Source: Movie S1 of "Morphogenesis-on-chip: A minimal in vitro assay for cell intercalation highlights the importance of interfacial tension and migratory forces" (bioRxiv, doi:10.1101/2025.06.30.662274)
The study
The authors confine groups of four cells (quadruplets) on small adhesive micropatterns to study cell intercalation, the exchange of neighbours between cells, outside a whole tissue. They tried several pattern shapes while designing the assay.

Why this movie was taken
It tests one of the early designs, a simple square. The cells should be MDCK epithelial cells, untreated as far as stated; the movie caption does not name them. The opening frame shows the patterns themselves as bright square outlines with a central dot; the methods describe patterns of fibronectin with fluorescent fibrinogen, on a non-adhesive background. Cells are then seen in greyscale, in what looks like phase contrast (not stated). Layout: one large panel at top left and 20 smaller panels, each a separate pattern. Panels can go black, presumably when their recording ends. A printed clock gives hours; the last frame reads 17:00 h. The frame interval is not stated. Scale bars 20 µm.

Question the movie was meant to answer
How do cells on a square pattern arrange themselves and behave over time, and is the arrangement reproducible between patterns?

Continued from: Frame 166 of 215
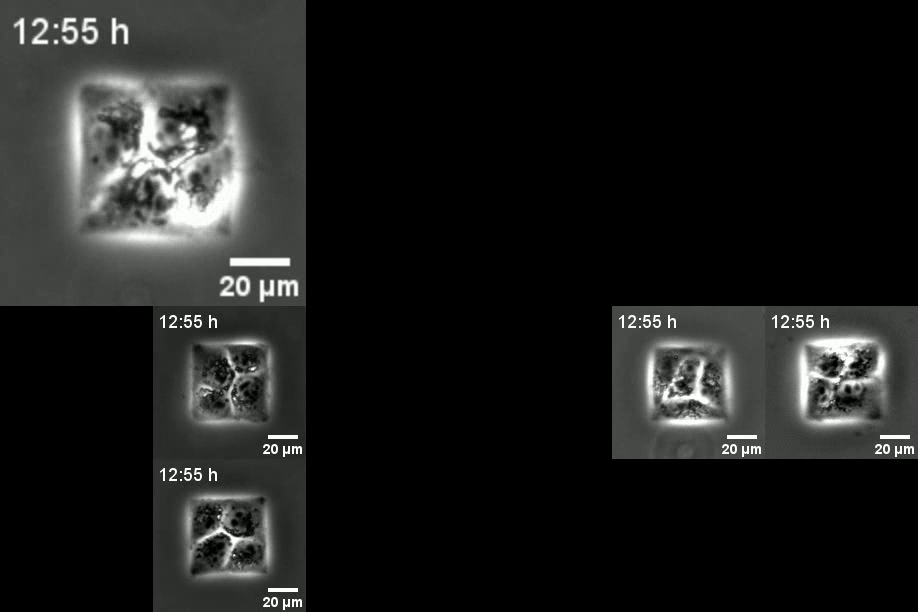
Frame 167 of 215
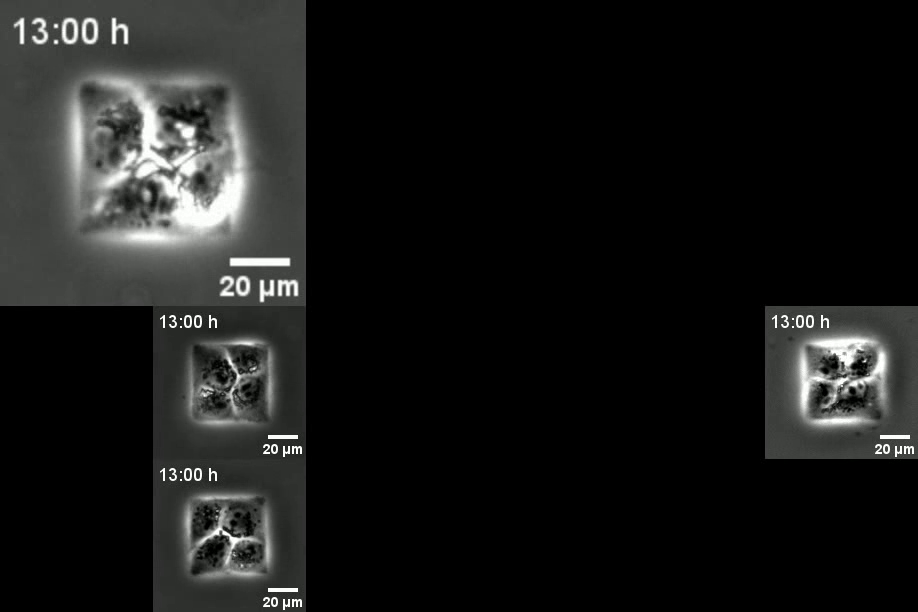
The surviving quadruplets keep their arrangement over these five minutes, which fits junctions that remodel over hours. In the enlarged group, the upper-right and bottom cells still appear to share the short central contact, among the same refractile pockets. The bright crescent on its lower-right cell also persists, so it is more than a momentary flash. That cell is probably thicker or partly retracted there, but it has not become a sphere and no division is seen.

In the right-hand third-row group, the upper-right cell keeps a rounded outer edge beside a notch where its lower contact reaches the margin. Junctional actomyosin probably pulls the free edge inward there. The four contacts nearly meet at one point, too closely to say which pair touches.

The three-beside-one record ends with its cells spread and joined and none clearly rounded in its last image. Mitotic rounding therefore does not explain this ending either. Four panels remain.

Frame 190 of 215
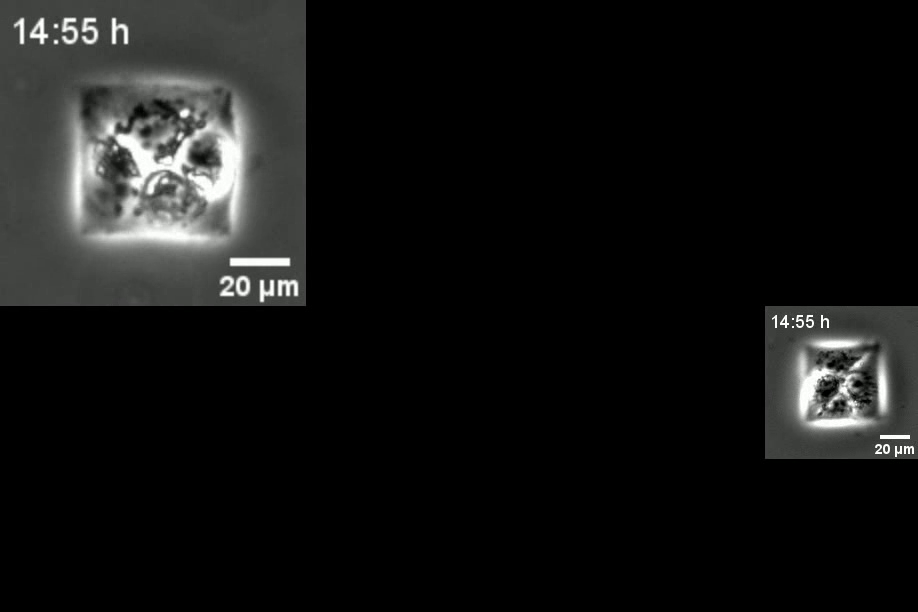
The quadruplets keep their four-cell organisation, but turning in the enlarged group has slowed to a creep. Its cells move counterclockwise by only about 30° in almost two hours, some 15–20° per hour, and pass from corner to side layout. Meanwhile the contacts become thicker and brighter and the bottom cell grows dome-like. The cells are probably taller and more contracted, through junctional actomyosin or a build-up of cells' volume, though fluid or debris between them could also brighten the contacts. The outer end of the upper-left contact reaches the corner and stays there while the cell bodies creep on, as if anchored. The glare now hides whether the top and bottom cells still touch.

The right-hand cell has kept its bright crescent for about two hours without dividing, which argues against ordinary mitotic rounding and favours a thickened or partly retracted cell.

The left third-row group also turns counterclockwise from corners to sides, and the same pair keeps its long central contact. Its record and one below end without obvious rounding, leaving two groups, both now near the side layout but too few to show a preferred end state.

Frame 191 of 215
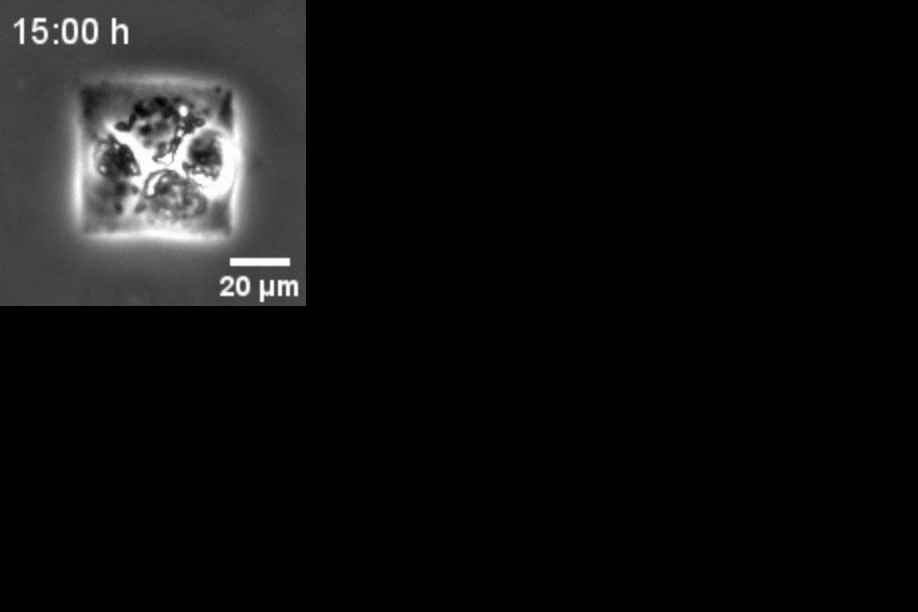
The last surviving quadruplet keeps its one-cell-per-side layout over these five minutes; at its present creep of roughly 15° per hour, no turn would be visible, and no neighbour exchange is seen. The contacts between the left and top cells and around the centre look slightly thinner and less glaring, while the cell bodies stay in place. Such a small, quick change is more likely fluid or membrane shifting over the junctions than the junctions relaxing. The centre is still too bright to tell whether the top and bottom cells touch. The right-hand cell keeps its bright crescent, again without dividing.

The other group's record ends. In its last image four cells are still joined near the side layout, and the left one has a thick, bright outer margin, as if drawn in or thickened there. Early mitotic rounding is possible, but the cell is not a sphere and no division is shown. With one group left, later behaviour says nothing about reproducibility.

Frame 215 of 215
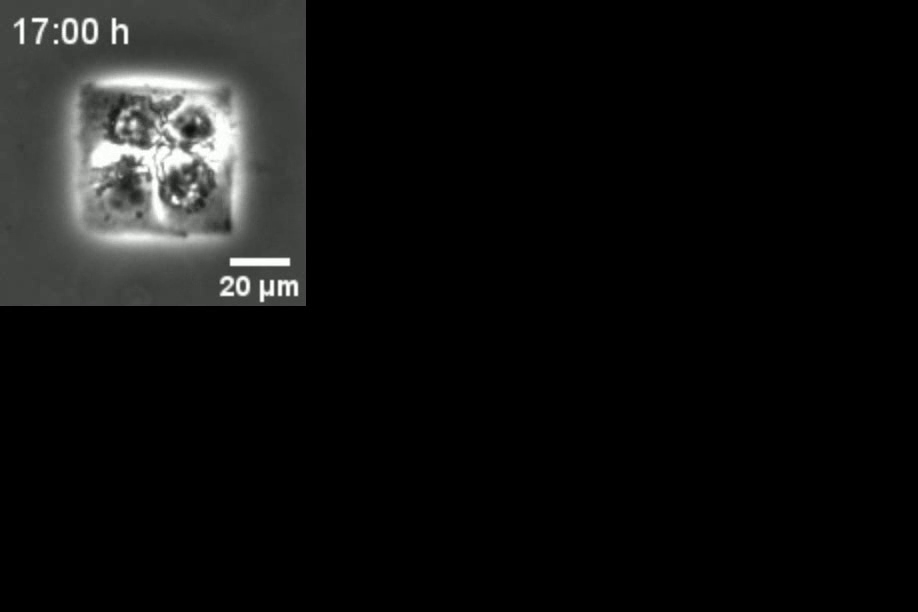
The last quadruplet keeps creeping counterclockwise, by roughly 25–30° in two hours, so it never truly stopped: there was at most a brief lull near 15:00, and the pace of about 15° per hour is that of the previous two hours. The upper-left contact, held at the corner until then, slips down to the left side by about 16:10, which makes the passage from one cell per side to one per corner look faster than the cell bodies move. Less well-aligned Rac-driven protrusion, stronger adhesion or crowding of taller cells could each explain a pace so far below the early 60° per hour.

The four contacts end almost at one point, so whether the old pair still touches cannot be read and a late exchange cannot be excluded. The cell with the bright crescent still has not divided.

Across the movie, the square reproducibly holds cohesive groups, but not one arrangement. They rotate in either direction, sometimes reversing, through corner and side layouts. Most keep their neighbours as far as can be read, but one group repeatedly exchanges them at the edge and another apparently switches its touching pair. The square's symmetry probably gives no orientation a lasting advantage, and uneven recording lengths limit comparison.

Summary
Groups of four cells, probably MDCK, grip the fibronectin edge of each square and bind one another through junctions, forming a miniature epithelium that spans the non-adhesive gaps. Most islands were covered at 00:00, and the visible gaps closed by about 01:50. Nearly all groups then rotated, alternating between one cell per corner and one per side: over each record, ten of 20 distinct islands turned net clockwise and eight counterclockwise, and two made little net turn. At least one reversed, near 07:00. Polarity aligned through cell–cell adhesion probably drives this, as in other confined epithelia (PMC9943890); neither Rac nor E-cadherin was imaged.

The enlarged group turned counterclockwise at about 50–60° per hour for eight hours, slowed to about 30–45° per hour by 12:00, and crept at about 15° per hour from 13:00 to 17:00 as its contacts thickened. One opposite pair apparently kept the central contact until about 13:00; afterwards it could not be read. One third-row group instead exchanged neighbours about four times (near 04:30, 07:00, 10:45 and 12:20).

Recordings ended unevenly: 12 of 21 panels remained at 10:00, five at 12:55 and one after 15:00. Some endings followed cell rounding, others did not; no division was resolved.

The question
The movie answers largely. Quadruplets on squares reproducibly cohere and fill the pattern, but they do not adopt one reproducible arrangement. At 04:30 (frame 65), different islands simultaneously show corner layouts, side layouts and near-fourfold crosses; frames 131 and 166 still show mixtures. Frames 11–65 show that corner and side layouts are largely phases of rotation. In the first six hours the typical net turn was about 38° per hour, against about 2–3° on the cross-shaped pattern of Movie S4, so it is the square that fails to fix orientation. Rotation mostly preserves neighbours, but not always: frames 56–72 follow one exchange from start to finish. Unlabelled cells, glare at the centre and near-fourfold crosses mean further exchanges could be missed. Loss of panels prevents judging late reproducibility. Two bottom-row panels are one island shown about 10 min apart, so the sample is 20.

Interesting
1. In the exchanging group, a wedge-shaped cell each time let go of one stretch of the edge and slid clockwise between two neighbours, so they parted and another pair met behind it. Exchange may thus come from crawling along the perimeter as well as from a shrinking central contact. I am fairly confident of the events, less of the cause. Nuclear and E-cadherin labels with traction maps would test it; Rac inhibition would test the drive.

2. The enlarged group turned about twice round with apparently the same central pair, and slowed as its contacts brightened. Crowding, stronger adhesion or raised contractility could cause the slowing, as could ageing of the culture or light exposure. Confidence is low for the cause, because this is one group and phase glare is ambiguous. Height imaging, myosin reporters and blebbistatin, with reduced-light controls, would help.

3. Some groups hold near-fourfold crosses. In one bottom-row group, a cell marked by paired nucleoli lay outside the short central contact at 01:15, passed hours near a fourfold point, and then shared a contact of about 10 µm with the opposite cell by 07:00. Fourfold vertices often delay exchanges in vivo (PMC11500814), so opposing tensions may balance there. Confidence is moderate, because the early contact was short. High-resolution junction imaging with laser ablation, or local optogenetic RhoA activation to tip the balance, would test this.

